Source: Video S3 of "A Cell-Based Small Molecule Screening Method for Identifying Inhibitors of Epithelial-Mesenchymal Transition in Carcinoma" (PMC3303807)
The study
The authors use NBT-II cells, a rat bladder carcinoma line that grows as epithelial colonies, to test how small molecules designed against signalling proteins affect the cells' response to three growth factors: EGF, HGF and IGF-1.

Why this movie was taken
It is a follow-up to the plate screen, for one compound, BMS-536924, designed to block the IGF-1 receptor (and insulin receptor). Cells were plated sparsely and grown for 72 h into colonies, then kept overnight in medium, with compound in the treated wells. Growth factor was added just before filming. Six panels: top row (Control) growth factor only, with EGF (A), HGF (B), IGF-1 (C); bottom row BMS-536924 plus EGF (D), HGF (E), IGF-1 (F). Greyscale transmitted-light images, with no fluorescent marker shown. One image every 5 min for about 19 h; clock (h:min:s) at the top left of each panel. No scale bar; compound dose not stated for the movie.

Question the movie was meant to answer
How do the colonies and their cells behave over time with each growth factor, and does the compound change this for any of them?

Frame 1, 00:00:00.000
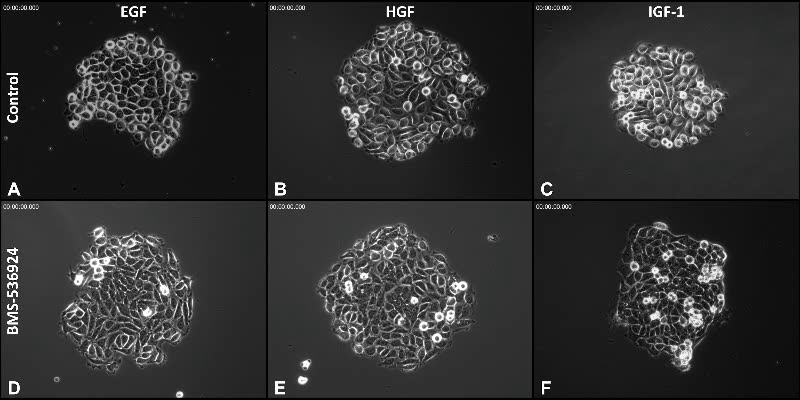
NBT-II cells are carcinoma cells that still behave as an epithelium, and at time zero all six colonies are cohesive islands with almost no cells lying free around them. They are not equally epithelial, though. In the EGF control and the treated IGF-1 colony, neighbours meet along tight polygonal borders, while the IGF-1 control is a small, packed cluster of rounded and spindle cells, and the others lie between. In epithelia like this, E-cadherin junctions and desmosomes, tied to actin and keratin, hold the sheet together.

EGF, HGF and IGF-1 act through separate receptor tyrosine kinases: EGFR, Met and the IGF-1 receptor. From other work, these feed shared Ras–MAPK, PI3K and Src pathways that can dismantle junctions, induce repressors such as Slug, and drive spreading and migration, the scattering form of EMT. BMS-536924 should block the IGF-1 receptor kinase, so a selective compound would spare scattering by EGF and HGF but keep the IGF-1 colony together. Loss of all three responses would suggest off-target action, a shared requirement, or toxicity.

Growth factor has only just arrived, so this is the baseline. The treated colonies have already had a night in compound. They contain bright, rounded cells, most numerous in the IGF-1 well, some paired as if dividing, others possibly detaching or dying. The controls have some too, especially with HGF and IGF-1, so one still frame cannot tie them to the drug.

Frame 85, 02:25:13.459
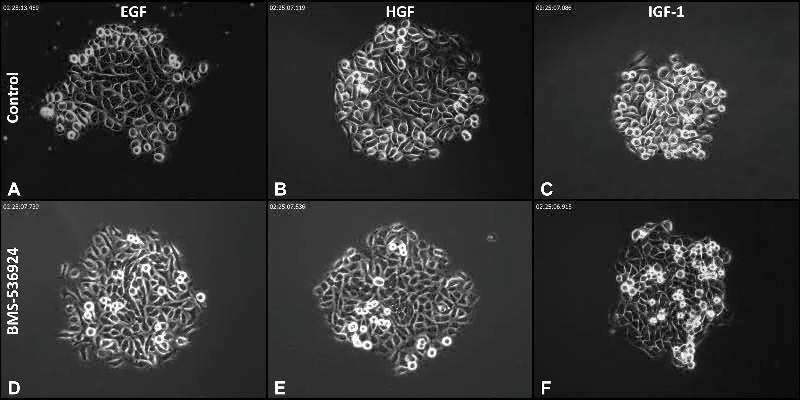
The colonies facing EGF and HGF are starting to loosen, with or without compound. With EGF alone, rim cells push outward in lobes and groups at the corners begin to separate, while interior cells stretch. The compound-treated EGF colony also frays, its cells more spindle-shaped and gaps opening at the edge. Both HGF colonies mostly keep their outline, but their cells change shape and position. A response within 2.5 h probably reflects Rac-driven protrusion and junction remodelling more than completed transcriptional EMT.

The IGF-1 control is restless but compact: cells shuffle past one another and a thin, flattened cell now extends beyond the rim. With compound, the IGF-1 colony's outline and thin-bordered sheet barely shift, consistent with receptor blockade. Its bright, rounded cells have multiplied, by roughly half. Division supplies some of them: one large rounded cell splits into an equal pair within about 20 minutes of the start, and others follow. Delayed flattening of daughters, weakened adhesion or toxicity may account for the rest.

In the treated HGF well, two free bright cells reach the colony, by crawling or drifting, so they were not shed during filming.

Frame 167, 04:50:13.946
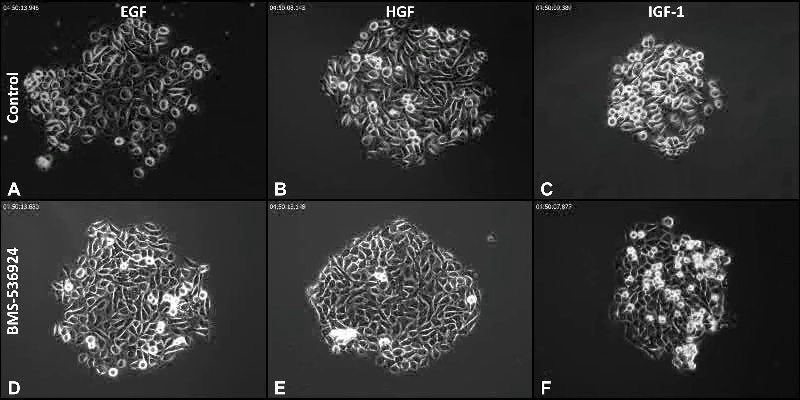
Motility and cell separation have come apart. With EGF alone, cells separate as well as move: the colony spreads into lobes, gaps open between interior cells and rounder cells stand apart at the rim, so junctions are probably giving way as traction rises. With HGF alone, cells elongate and slide past neighbours, leaving an indented margin, but most stay in contact. IGF-1 control cells rearrange vigorously within a compact colony. Two that step off the rim are back against it within about half an hour, so their adhesions still hold or re-form.

With compound, the EGF colony keeps stretching and reshuffling. The HGF colony broadens as a flatter, fairly smooth-edged sheet, while bright cells gather into a persistent clump, perhaps poorly attached or dying.

The compound-treated IGF-1 sheet remains nearly still, yet its cells still divide. Two cells near the top round up and each becomes a close pair within about 30 to 45 minutes, as expected of mitosis, and one pair then begins to spread. Other bright cells behave differently. A pair at the top stays small and round for the last hour and a half, and a neighbouring cell turns granular, then condenses into a solid bright body. Slow re-attachment or death fits those better, so blockade and some toxicity may coexist.

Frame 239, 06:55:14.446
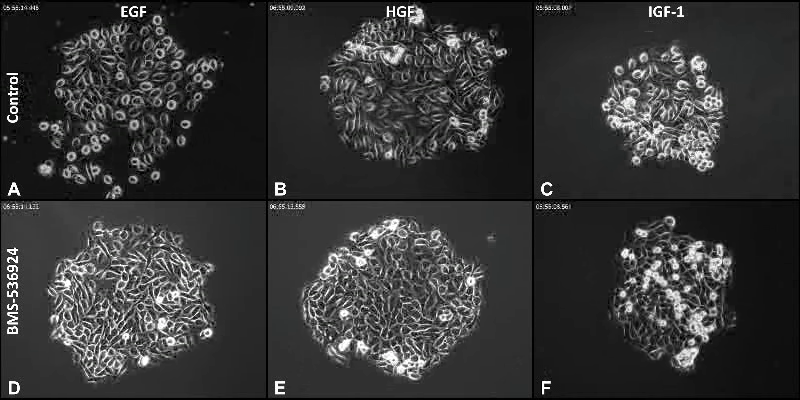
EGF is now turning loosened contacts into actual scattering. The control colony first draws in its side lobe, then a file of cells leaves the lower margin, and by the end loose groups and single cells stand clear with gaps behind them. Junctions there are probably failing under traction. With HGF alone, the colony spreads but holds together, its interior cells elongated and flattened. IGF-1 cells stream past each other, and a projecting cluster is reabsorbed before another forms. Rim cells now sit farther apart, so cohesion may be starting to weaken.

Compound-treated EGF cells still reshuffle as spindles, but the colony fills out without shedding comparable groups, so separation may be partly dampened; one colony cannot prove it. In the treated HGF colony, the bright clump shrinks and breaks up while others appear around the rim, making my suggestion of dying cells less likely.

The treated IGF-1 colony stays nearly frozen, including the top pair. Because the other treated colonies move freely, general paralysis by the compound is unlikely, although EGF or HGF could be rescuing them from toxicity.

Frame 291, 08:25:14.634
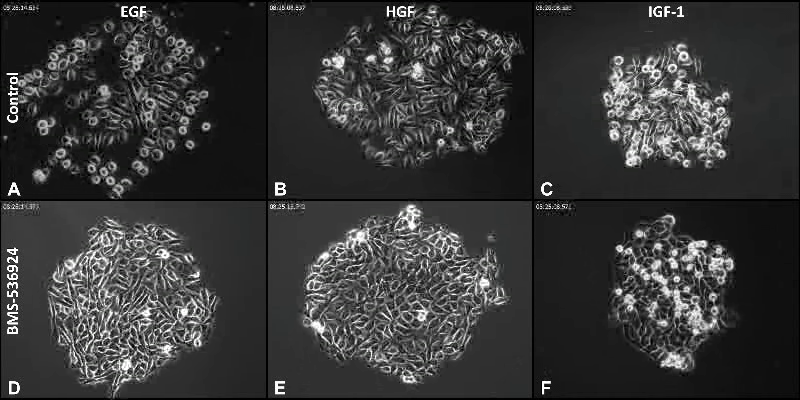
Scattering under EGF proves to be partly reversible. Cells that stood clear below the control colony come back into near-continuity with it within about half an hour, while others push out from the opposite flank. The interior then opens into wide gaps, bordered by a band of long, parallel cells. These cells probably still hold their neighbours and are being stretched as the two sides pull apart. Individual contacts seem to break and re-form, with breakage now winning.

HGF control cells stream in aligned swirls, and gaps now appear along the lower margin, so cohesion is weakening later than with EGF. The IGF-1 control draws into a dense core, then loosens again, its inner cells elongated.

With compound, the EGF colony stays packed and sends out a thin strand of spindle cells. The HGF colony extends a side group that remains attached. Motility therefore persists with both, but neither disperses like the EGF control. The treated IGF-1 colony still barely rearranges, and most of its rounded cells stay in place.

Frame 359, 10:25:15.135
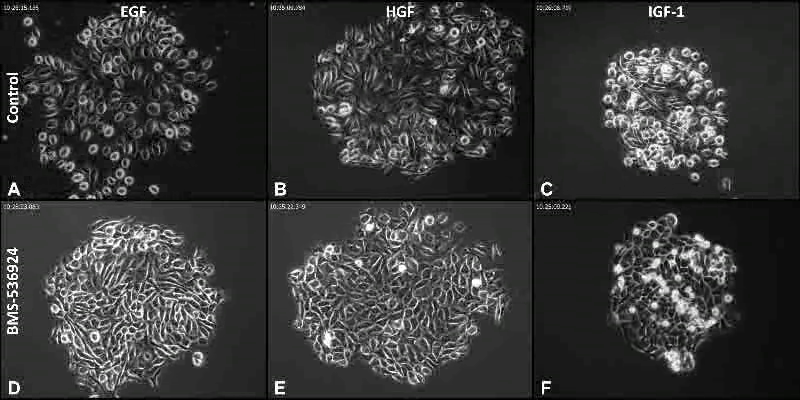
IGF-1 signalling now produces a true escape. A cell leaves the control colony's lower rim, crawls well clear over about an hour to the edge of the field, and a flattened cell, probably the same one, is then seen closer in. A second cell stands just off the rim, while inside, elongated cells keep re-aligning. Adhesion seems to yield cell by cell, later than with EGF.

EGF control cells open gaps in one part of the colony and close them in another, and small groups now lie free at two flanks. HGF control cells circulate around a thinned interior, and the gaps at the lower margin have closed.

With compound, EGF spindle cells stream in parallel and their thin strand broadens into the colony. HGF cells along the top separate and the margin frays, so Met-driven loosening looks delayed rather than blocked.

The treated IGF-1 colony stays in place. Near its top, a cell brightens and rounds up below one that was already round, then shifts about one cell width in some 20 minutes to sit against it. The new pair there is an encounter, not a division, and shows that small local movements persist while the sheet as a whole does not rearrange.

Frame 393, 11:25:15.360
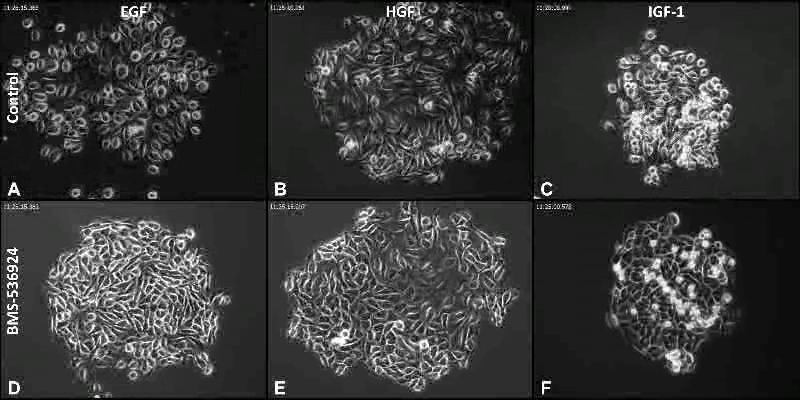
IGF-1 control cells again prove able to leave and rejoin. The escaped cell or cells below the colony crawl back to the rim within about 45 minutes, while flattened cells push out at one flank and a small cluster protrudes from the lower rim. Inside, parallel, stretched cells border an opening that then closes, so contacts probably re-form as quickly as traction parts them.

EGF control cells largely vacate the lower flank, leaving a few at the field edge, widely separated from the colony. HGF control cells keep streaming around a thinned interior without breaking up.

With compound, several EGF cells now round up and stand off the lower margin. This weakens my earlier suggestion of dampened separation, though shedding remains later and smaller than in the control. The HGF colony opens through its upper interior, where cells flatten, stretch and part, supporting a delayed Met response.

The treated IGF-1 colony barely rearranges, and most rounded cells persist, so blockade and toxicity remain entangled.

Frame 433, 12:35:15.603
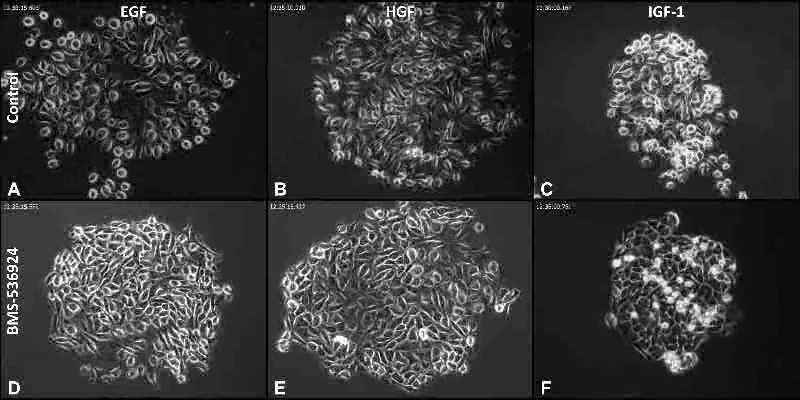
IGF-1 signalling now drives group departure as well as single-cell escape. The control colony draws in its earlier lower cluster and briefly pushes out an upper lobe, then cells along one lower flank loosen and move off as a broken file that reaches the field edge. Another cell stands off the side. The rest remains a dense core, so adhesion probably fails locally where traction is concentrated.

EGF control cells again bridge the vacated lower flank with a loose trail ending in a small group, while a gap opens in the interior. HGF control cells refill their thinned centre, but lie more openly spaced, elongated and still collective.

With compound, the EGF cells that had stood off the lower margin largely rejoin it, so their separation is also reversible. The HGF colony closes its upper opening as cells redistribute, and a pair or so stands off one flank.

The treated IGF-1 colony keeps its outline; only its row of rounded cells becomes slightly less continuous. It shows nothing like the control's departures, consistent with receptor blockade but not excluding toxicity.

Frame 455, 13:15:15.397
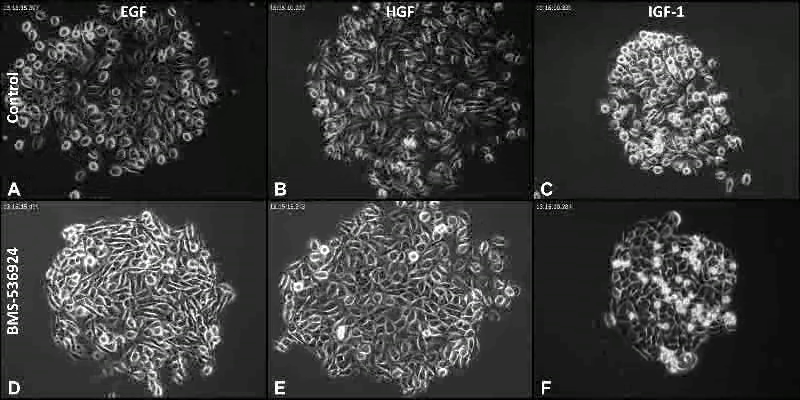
IGF-1 control cells that left as a broken file now split by fate. Most of the file is drawn back into or lost from the flank within about 15 minutes, leaving a small group outside. Those cells stretch thin alongside one another, then shorten and part, ending as two separate cells beyond the rim. Behind them the crowded lower core spreads out and gaps open along the opposite flank, so local cohesion is loosening while the colony stays together.

EGF control cells mostly clear the lower trail again, some probably rejoining and others leaving the field. HGF control cells push the lower margin outward as a looser, still collective front.

With compound, EGF cells align into sweeping bands of spindles, while a few step off the lower edge and a small tip protrudes there. HGF cells at the upper flank separate widely, and the pair standing off is met by neighbours, strengthening the case for delayed Met-driven loosening.

The treated IGF-1 sheet still does not rearrange, but one cell on its flank swells abruptly beyond the rim, turns granular within about five minutes and then brightens into a compact mass. Ballooning followed by condensation suggests a blebbing, perhaps dying cell more than a migrating one, although rounding for mitosis cannot be excluded.

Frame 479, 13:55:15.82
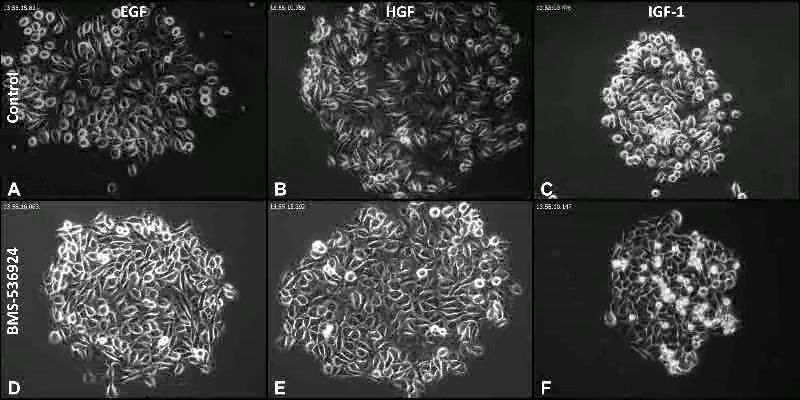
IGF-1 control cells are pulling themselves back into a compact colony while a few stay out. The loosened lower flank is drawn in, the side gaps close, and long inner cells curve around one another, so most adhesions still hold or re-form. The two separated cells move to the field edge and again lie side by side, while another stands below the rim and a couple sit off one side.

EGF control cells refill the thinned centre and retreat into a crowded lower band, leaving single cells behind. HGF control cells do the opposite: a dense, aligned band gathers along one flank while a large opening grows in the lower interior, bridged at its outer edge by a thin arc of cells. Collective traction is probably stretching the sheet faster than contacts break.

With compound, the EGF colony's parallel spindles shorten and lose alignment in its centre, while a few still project below. In the HGF colony, the side cells close up with the main sheet and several upper cells round up, so its loosening is also partly reversible.

In the treated IGF-1 colony, the swollen flank cell breaks up into a cluster of irregular bright lumps, which fits death better than a clean division. A cell at the lower rim rounds up and may split, while the sheet around them stays in place.

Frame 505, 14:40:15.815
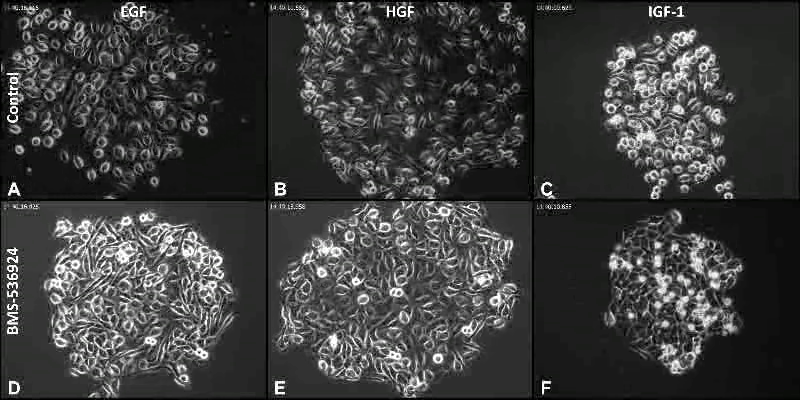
IGF-1 control cells keep trading cohesion for escape. The two cells at the field edge crawl back toward the lower flank. One rejoins there within about 25 minutes, while the other lingers just outside the rim, and the cell below the rim rejoins. By the end, small groups protrude at or just off the lower rim again. Inside, many long, curved cells shorten and round up, perhaps as tension along their shared contacts drops.

EGF control cells disperse their crowded lower band, so the lower half becomes a loose array with single cells standing apart. HGF control cells do the reverse of their earlier stretching: the flank band spreads and the lower opening refills within about 25 minutes, so the gap was not a lasting rupture.

With compound, EGF spindles regain their diagonal alignment. In the HGF colony, upper cells spread apart again, and one rounded cell becomes a pair within five minutes, probably dividing. With the early divisions in the treated IGF-1 colony, that argues against general mitotic arrest by the compound. The treated IGF-1 colony stays put, its bright cells shifting only slightly.

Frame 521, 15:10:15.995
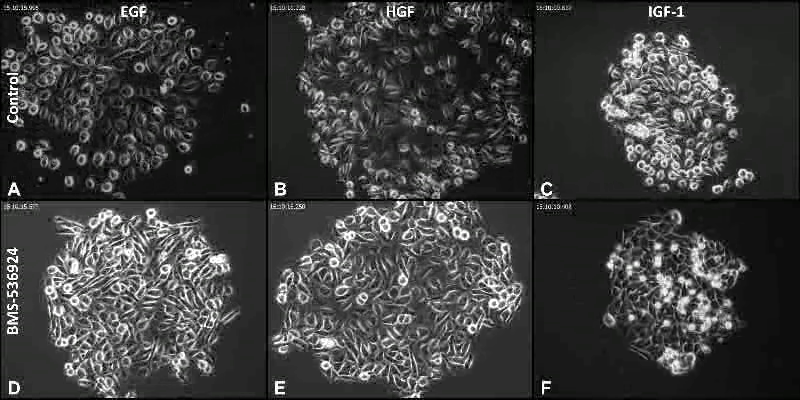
IGF-1 signalling keeps the control colony's cells cohesive in some places and lets them go in others. The group below its lower rim is absorbed into a crowded block within about 15 minutes, and the block then spreads into a looser margin. Cells that briefly stand off one flank also return, while a few at the opposite lower corner stay outside and draw together. Inside, the shortened cells lengthen again into curved, aligned streams, so tension probably rises and falls as traction is redistributed.

One EGF control cell crawls clear of the flank within about 15 minutes and stays out. The HGF control's lower interior reopens while its rim holds, another turn of its stretch-and-refill cycle.

With compound, EGF spindles swing into new orientations and several project at the upper corner. Two bright pairs near its lower rim disappear, perhaps daughters flattening after division. HGF cells spread and flatten through the centre as rounded cells collect at the flanks. The treated IGF-1 colony remains essentially still.

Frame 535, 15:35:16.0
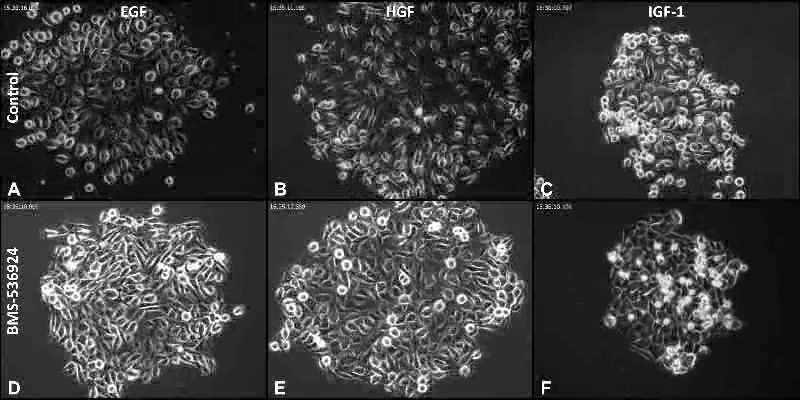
IGF-1 control cells now lose cohesion along the colony's lower edge. The crowded block there thins and breaks into small clusters within about 20 minutes, with clear gaps opening between them and the core. The group already outside the lower corner first strings out into a chain, then splits into separate cells, while one flank pushes outward. Traction is probably pulling the margin apart at its weakest contacts, a broader loosening than the earlier single-cell escapes, though it may again reverse.

EGF control cells do the opposite below their colony: most of the loose trail draws back into the body, leaving a few stragglers, and the cell off the flank stays out. HGF control cells refill the lower interior.

With compound, EGF spindles keep reorienting, and a cell at one flank shortens from a projecting spindle and rounds up. More HGF cells round up across the flattened centre, perhaps entering mitosis or loosening their adhesion. The treated IGF-1 colony remains essentially unchanged.

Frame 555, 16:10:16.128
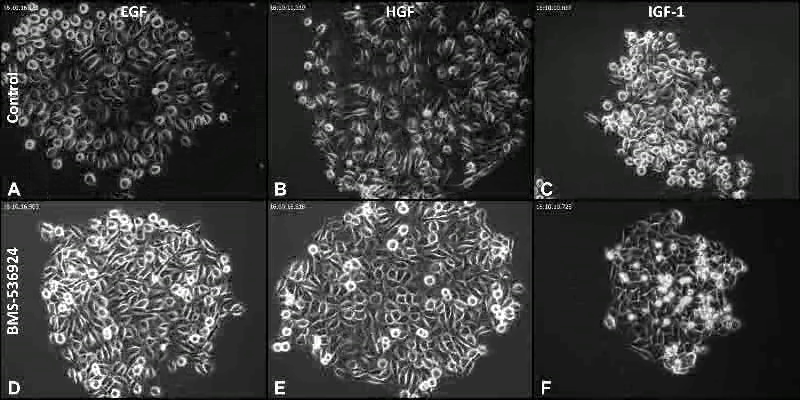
IGF-1 control cells reverse the marginal loosening seen at the last time point. The small clusters below the colony merge with the body within about 30 minutes, and the outlying cells at the lower corner gather into a tail beside it. Meanwhile a thin cell stretches off the opposite flank. Contacts probably re-form quickly enough for traction to pull the colony together again, so that loosening was not final dispersal.

The EGF control cell that stood off the flank crawls back almost to the rim, while the interior thins into a broad, sparse centre. HGF control cells string out along the upper flank, and long cells arc around a thinned lower corner.

With compound, EGF spindles shorten and the outline rounds. The flank cell that had rounded up is met by a rim cell that crawls out to it within about 10 minutes, and a third joins before all flatten. That small cluster is an encounter, not a division: EGF cells still leave the sheet and re-adhere with the compound present. Central HGF cells broaden into polygonal shapes, perhaps as tension eases. The treated IGF-1 colony remains essentially still.

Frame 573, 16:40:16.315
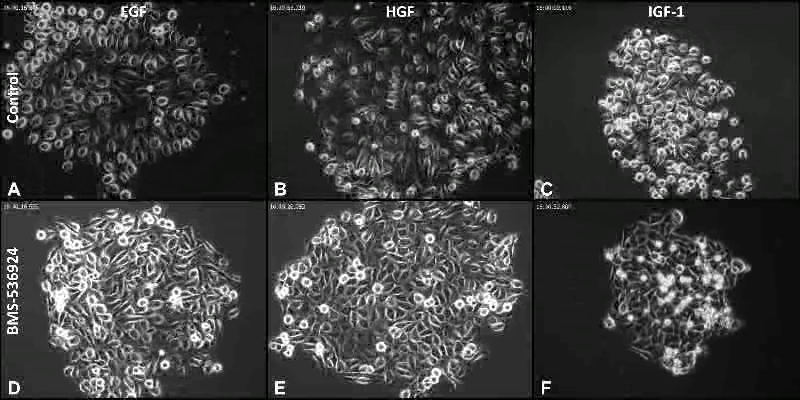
IGF-1 control cells loosen again, this time along a whole flank. The thin cell stretched off the opposite side is drawn back within about 15 minutes, while the tail at the lower corner spreads into separate cells and others step off the rim above it. A small gap also opens inside the colony, and many long cells shorten. Contacts probably yield where outward traction is strongest, while the core still holds.

EGF control cells refill their sparse centre with elongated cells as a file leaves the lower margin, and the flank straggler appears to rejoin. Collective flow and escape thus run together. HGF control cells abandon the arc at the lower corner and align below, while the upper flank thins, leaving a small cluster at its edge.

With compound, EGF cells lengthen again into aligned spindles. Central HGF cells lose their polygonal shapes and narrow, so that spreading was temporary. The treated IGF-1 colony remains essentially still, its rounded cells in place.

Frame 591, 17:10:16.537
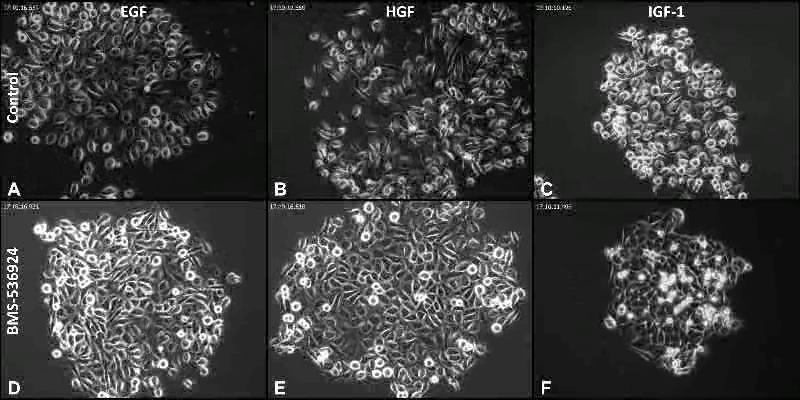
HGF control cells now come closest to real dispersal. Over about half an hour they stream toward one flank into a dense, aligned band, and the opposite side thins until its interior opens to the outside, leaving upper and lower groups with a few scattered cells between them. Earlier openings kept an intact rim; this one does not, so contacts there have probably failed under collective traction, though previous gaps refilled.

IGF-1 control cells do the reverse: those off the loosened flank close up with the body, the small internal gap fills, and a short tail remains at the lower corner. EGF control cells spread through the interior while the lower file loses its link, stranding a small group.

With compound, EGF spindles align toward the lower edge and a few cells protrude from one flank. Central HGF cells broaden again, and a rounded cell there appears to become a pair, possibly dividing. The treated IGF-1 colony holds its outline; one more cell near its top brightens, perhaps rounding up, and another near one flank rounds into a clear ring, as cells do before mitosis.

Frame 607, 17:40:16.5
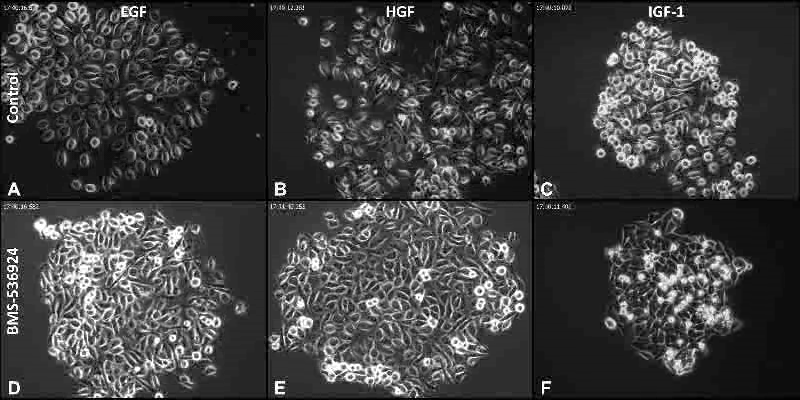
IGF-1 control cells gather into a rounded core while shedding a group, so cohesion and departure again run together. The lower margin retracts over about 30 minutes, leaving a cluster at the lower corner joined to the core only by loosely spaced cells. Inside, cells lengthen in parallel, probably under tension as contractile and outward traction compete.

HGF control cells spread back across the side opening from their dense band, though a gap persists in the upper interior. The broken rim I read as contact failure therefore did not commit the colony to dispersal. EGF control cells broaden and space out evenly; the stranded lower group goes out of view, rejoining or leaving the field, and two stragglers remain.

With compound, EGF spindles shorten and lose alignment. HGF cells flatten centrally as rounded cells line up along the lower margin, and one or two central rounded cells appear to become pairs, probably dividing. The treated IGF-1 sheet remains essentially still, but the flank cell that had rounded up becomes a close pair, probably dividing, so some cells there still cycle after more than 17 h of filming.

